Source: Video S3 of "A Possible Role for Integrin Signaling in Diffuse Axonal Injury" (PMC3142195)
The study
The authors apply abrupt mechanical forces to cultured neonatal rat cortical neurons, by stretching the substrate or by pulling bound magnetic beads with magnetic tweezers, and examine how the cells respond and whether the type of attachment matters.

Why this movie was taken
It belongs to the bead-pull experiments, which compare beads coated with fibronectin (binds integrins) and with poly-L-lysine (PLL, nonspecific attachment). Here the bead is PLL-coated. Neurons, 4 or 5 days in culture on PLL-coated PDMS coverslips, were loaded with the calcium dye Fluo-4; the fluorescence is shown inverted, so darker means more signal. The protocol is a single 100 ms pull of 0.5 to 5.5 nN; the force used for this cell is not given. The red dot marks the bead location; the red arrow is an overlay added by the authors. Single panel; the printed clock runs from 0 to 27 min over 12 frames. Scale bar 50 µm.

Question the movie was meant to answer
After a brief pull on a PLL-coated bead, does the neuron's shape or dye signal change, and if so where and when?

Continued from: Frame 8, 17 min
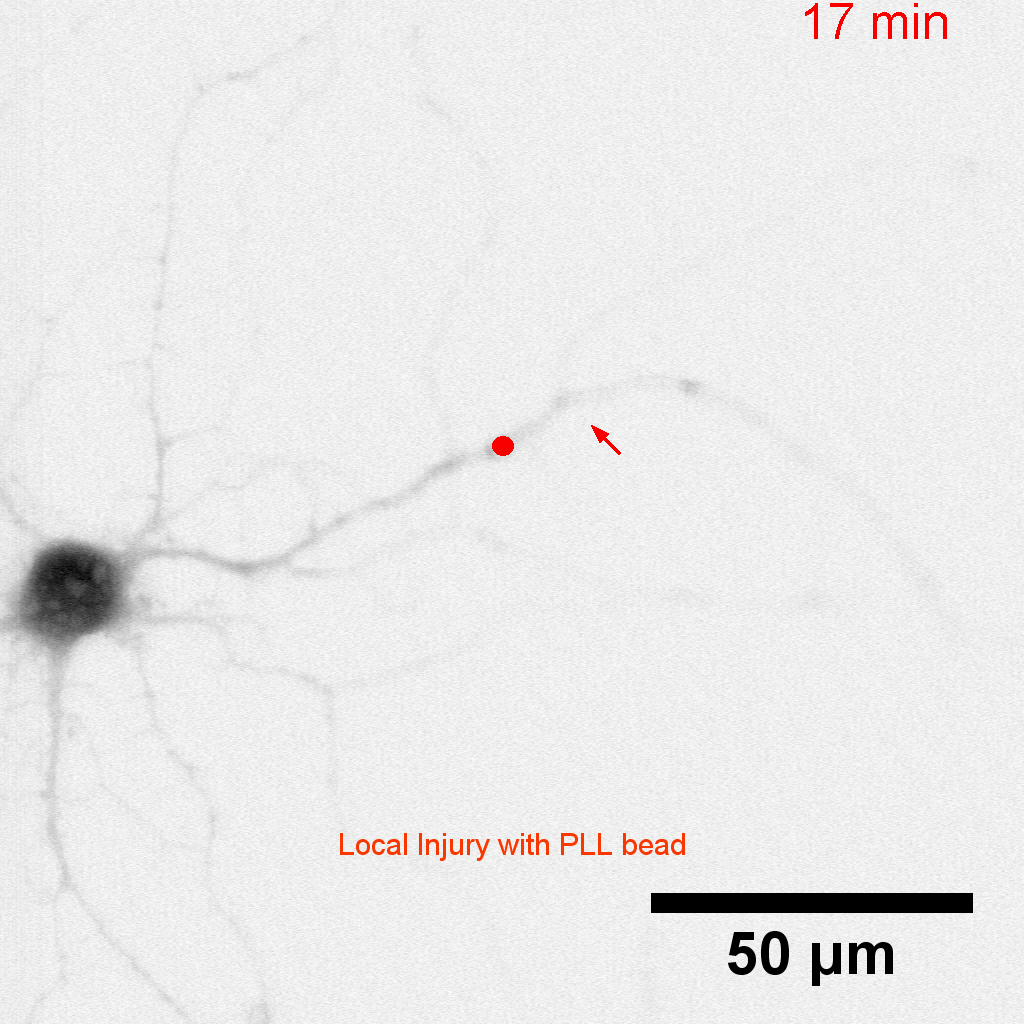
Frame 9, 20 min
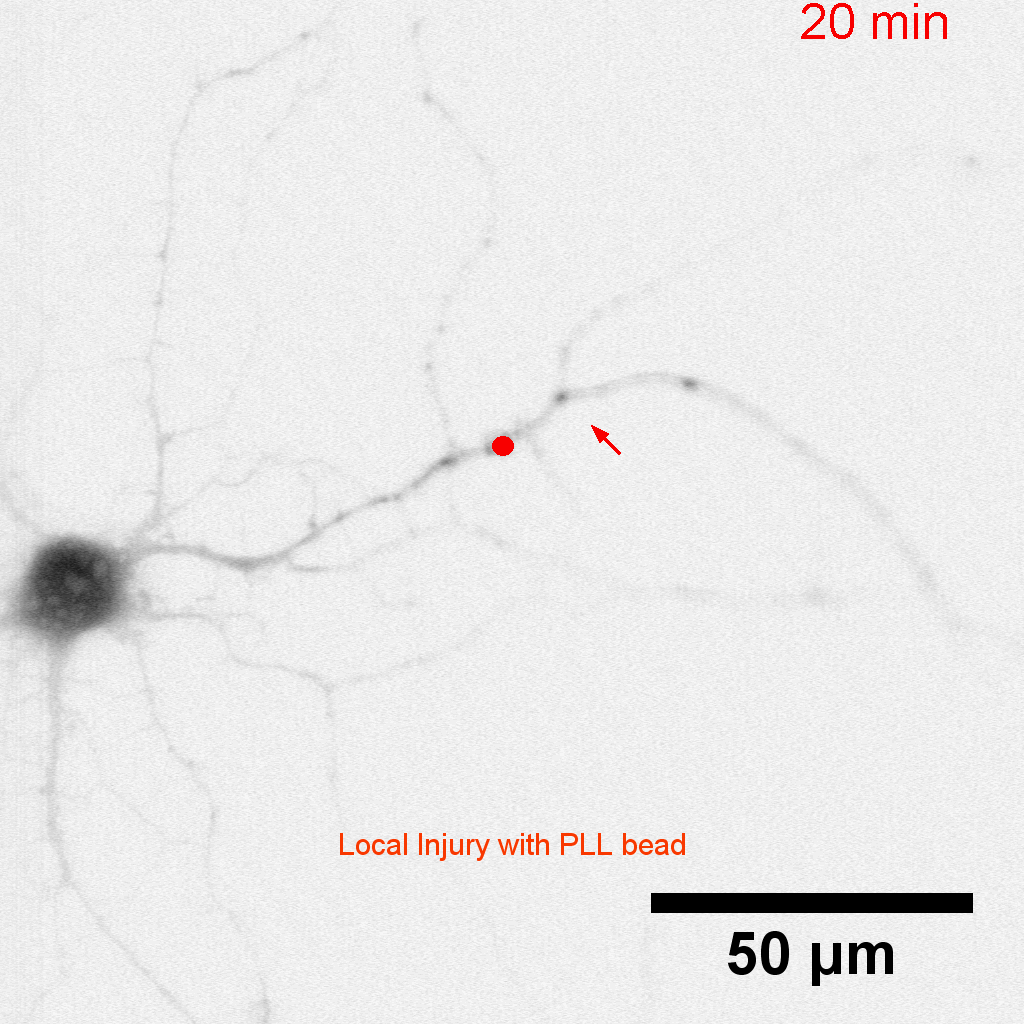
The neuron now shows a clear response centred on the pulled neurite. The node about 12 µm past the bead has become compact and dark, roughly 2 µm across, and its Fluo-4 signal has nearly tripled since 17 min. The thickenings just before the bead and farther out have risen by about 70 to 80%, and the shaft on both sides of the bead by about 45 to 90%. Over the same interval the soma has dimmed slightly and neurites on its other sides have changed by no more than about 20%.

Focus has returned toward the substrate, as the paler, softer soma and sharper fine processes show, but that would sharpen processes everywhere and cannot give this local excess. The cell-wide rise considered at 15 and 17 min is fading in the soma while the pulled neurite climbs. A local calcium rise is the simplest reading, with trapped dye or added volume as alternatives.

Beading also begins here: the thin process that joins just before the bead, smooth at 17 min, carries a row of small dark spots, and the first stretch of the node's side branch has become uneven. Some spots lie where faint ones were seen in the first frames, so swelling may start at weak points that already existed. The main neurite remains continuous.

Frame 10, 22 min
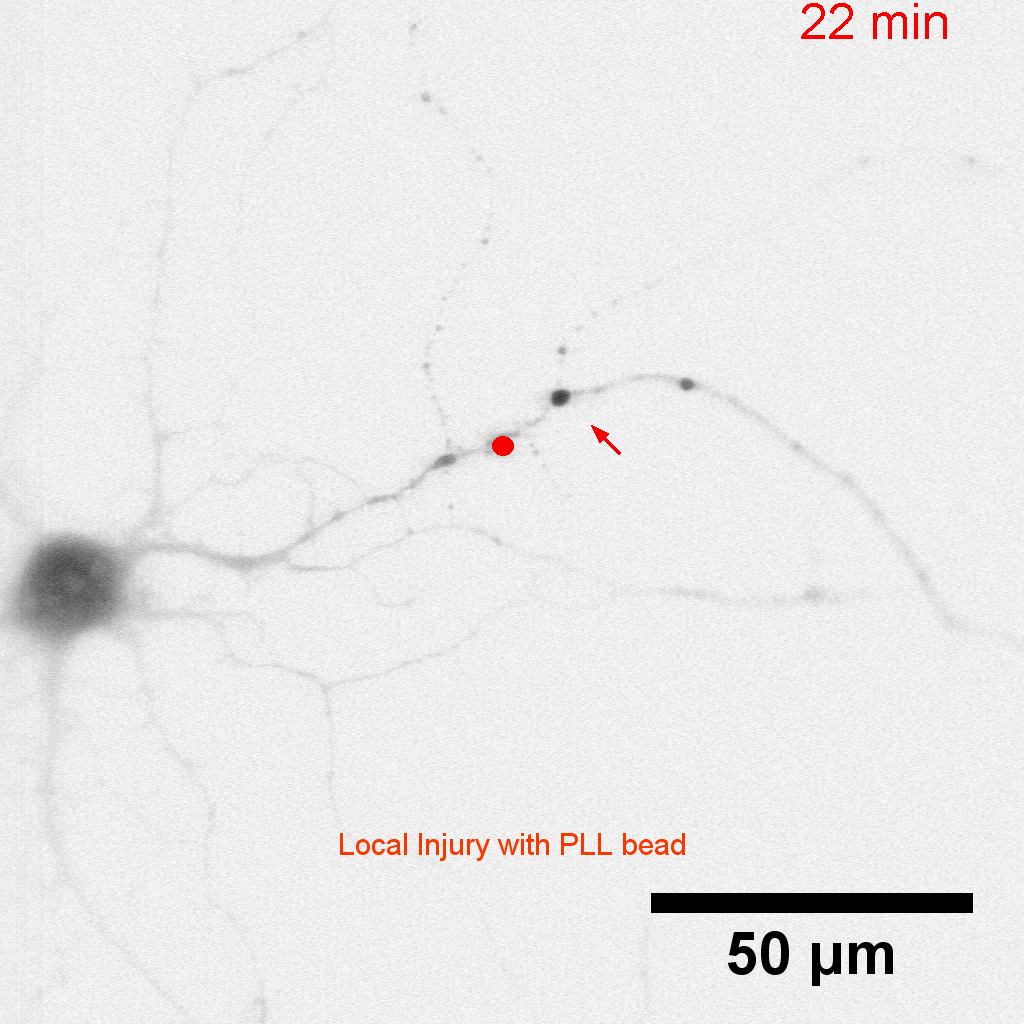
The neuron's local injury has advanced to unmistakable beading around the pulled site. The node about 12 µm past the bead has swollen from roughly 2 to 3 µm and its signal has more than doubled, while its side branch has changed from a faint, nearly continuous line into a row of separate varicosities. The thin process that meets the neurite just before the bead is now a string of beads with thin links, and a fine twig just past the bead, smooth at 20 min, has become a few isolated spots.

The main neurite is changing too. The short stretch between bead and node has thinned and lost about a third of its signal as the node fills, and the thickenings on either side of the bead are fuller. Better focus may sharpen these processes, but it would not enlarge the node or leave such thin links between beads.

Branches on the far side of the soma show no such beading, and the soma is paler, arguing against cell-wide calcium overload. Probably microtubules and the actin-spectrin skeleton are failing locally, so cytoplasm gathers into swellings; in other cultured neurons, mechanically triggered calcium entry is proposed to destabilise microtubules and produce varicosities (PMC7886671). Fluo-4 cannot separate added volume from raised calcium.

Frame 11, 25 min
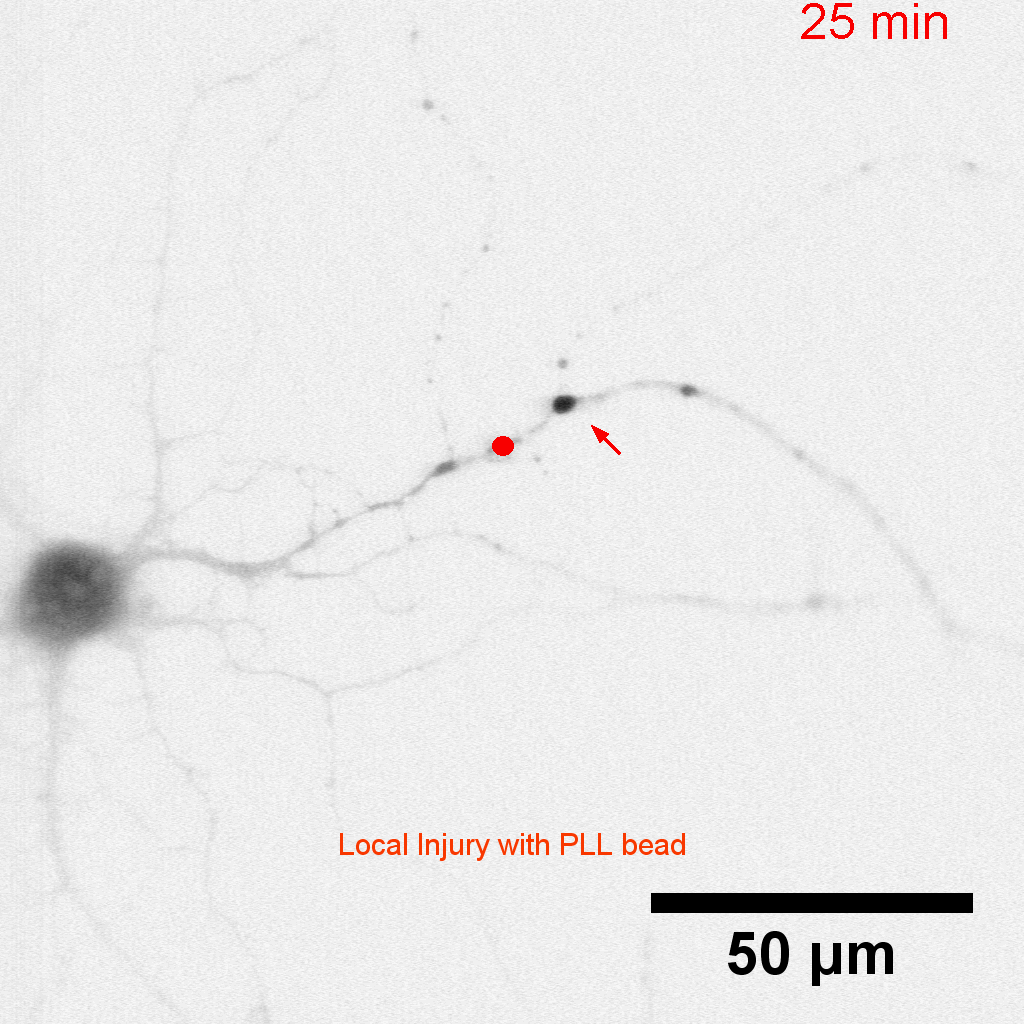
The local injury is progressing from beading toward fragmentation in the thinnest branches, while the main neurite holds. The node past the bead has swollen further, from about 3 to 3.5 µm, and is still intensely dark. On its side branch, the nearest varicosity has moved nearly 1 µm closer to the node, whereas beads farther out show only the stage drift shared by the soma. Some intermediate beads and most links between them have faded. The beaded process joining just before the bead is also breaking into isolated spots, and the twig just past the bead is down to two. Fine twigs that loop off the main neurite some 20 to 30 µm on the soma side, smooth at 22 min, now carry small beads and gaps, so the affected zone is widening.

Focus is a poor explanation, because equally fine twigs nearer the soma remain as clear or clearer. Probably the branch cytoskeleton is collapsing, letting residual tension draw material back and cytoplasm collect in the node; links too thin to see may still persist. The main neurite remains traceable on both sides of the bead, and the soma is compact without obvious darkening, so damage remains restricted to the pulled neurite and the fine processes joined to it.

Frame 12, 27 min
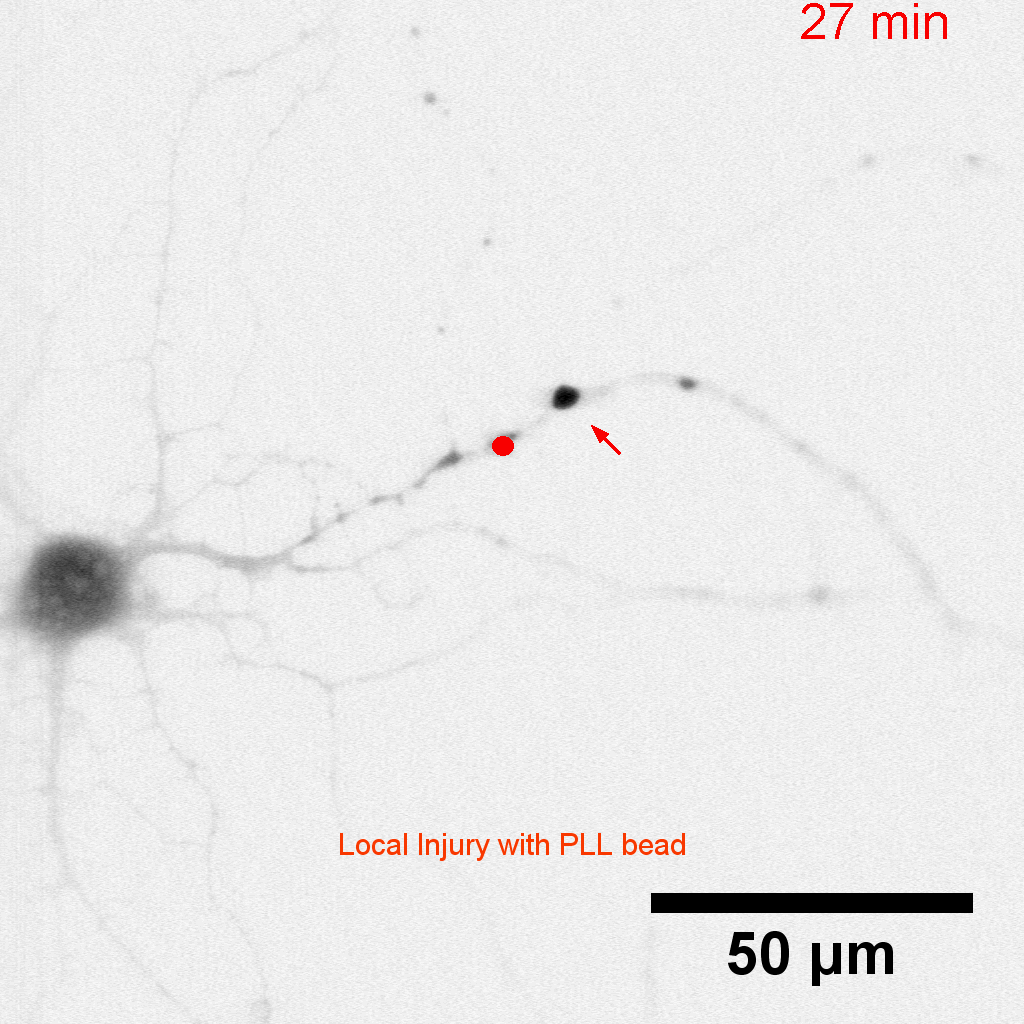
The injury is now deepening in the main neurite. On the soma side of the bead, a stretch that was uneven but nearly continuous at 25 min has become dark swellings joined by thin, pale links, over roughly 20 to 25 µm. The node past the bead has rounded up and grown again, from about 3.5 to 4 µm. The nearest varicosity on its side branch, already drawing closer at 25 min, is gone. It probably retracted into the node, though rupture and dye loss are possible. More spots have vanished from the process joining just before the bead, and the twig just past the bead has disappeared.

Failure of the microtubules and membrane skeleton, perhaps driven by local calcium and calpain, would explain this beading and retraction, but Fluo-4 shows neither directly; calcium-dependent spectrin cleavage by calpain does remodel this skeleton in other neurons (PMC12333566). The distal neurite is softer, perhaps from focus, yet remains traceable.

Twigs on the main neurite 20 to 30 µm from the bead stay beaded, whereas those closest to the soma and on its other sides stay smooth, and the soma is compact at about its starting signal. The damage is therefore centred on the bead, began to change shape about 20 min into the record, and runs without sustained whole-cell calcium overload.

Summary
A young neurite depends on microtubules, the actin-spectrin membrane skeleton and calcium pumping to stay slender and continuous. From 0 to 10 min this neuron showed no clear response, and most changes in visibility followed focus. At 12 min the pulled neurite alone brightened, to about 1.4 to 1.8 times its starting Fluo-4 signal, without changing shape. At 15 and 17 min the soma and other neurites brightened modestly too. At 20 min the signal in a branch-point node about 12 µm past the bead nearly tripled, the shaft around the bead brightened, and a thin process joining it began to bead, while the soma dimmed. By 22 min the node had swollen from about 2 to 3 µm, and its side branch and a fine twig past the bead had beaded. By 25 min these thin processes were fragmenting, and by 27 min the node had reached about 4 µm and the main neurite was beaded and constricted on the soma side of the bead. The soma, branches on its other sides and much of the distal neurite kept their form. Probably the cytoskeleton failed locally, letting cytoplasm gather into swellings; this dye shows neither cytoskeleton nor membrane integrity.

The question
Yes: both dye signal and shape change, around the bead and late. Signal rises in the pulled neurite from 12 min and sharply at 20 min; beading starts at 20 min, is unmistakable at 22 min and becomes fragmentation and spread at 25 to 27 min. The soma shows a modest, passing rise at 15 to 20 min, which could be calcium or illumination, but no swelling or sustained increase. The movie answers where and when clearly for this cell, but cause only partly. The pull is not marked on the clock, so times are into the record. Without an unpulled bead or neuron, light damage or spontaneous degeneration cannot be excluded, although smooth branches elsewhere argue against a uniform cause. Brief calcium transients could fall between frames. In the authors' fibronectin-bead movie a neurite with swellings from the first frame retracts about 140 µm from the bead, much farther away than the main damage here, but one cell of each kind cannot show that attachment type is the reason.

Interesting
1. From 22 min the node is darker than any part of the much thicker soma, and at 27 min it reaches the limit of the display. Added volume alone explains this poorly, so I favour locally raised calcium, with moderate confidence; concentrated or trapped dye could also do it. Ratiometric imaging, or a calcium-insensitive dye alongside, would separate these, and removing external calcium would test entry.

2. The pulled neurite brightens about 8 min before beading is visible, and damage then advances within minutes. This suggests slow local calcium loading that crosses a threshold for cytoskeletal failure, as proposed for calcium entry acting on microtubules in puffed neurons; delays of 10 min to hours are reported in other mechanical injury cultures (PMC7886671). Confidence is low to moderate, since focus changes, the early rise is small and the pull is unmarked. Faster imaging with calpain inhibition or labelled microtubules could test it.

3. Thin processes fragment first, one of them over tens of micrometres from the bead, while the thicker distal neurite stays traceable although its signal also rises about fourfold. Small calibre may leave little calcium buffering or cytoskeletal reserve. I am fairly sure of the pattern, not the cause; the thin process might belong to another cell. Sparse labelling and pulls on neurites of different calibre would test this.

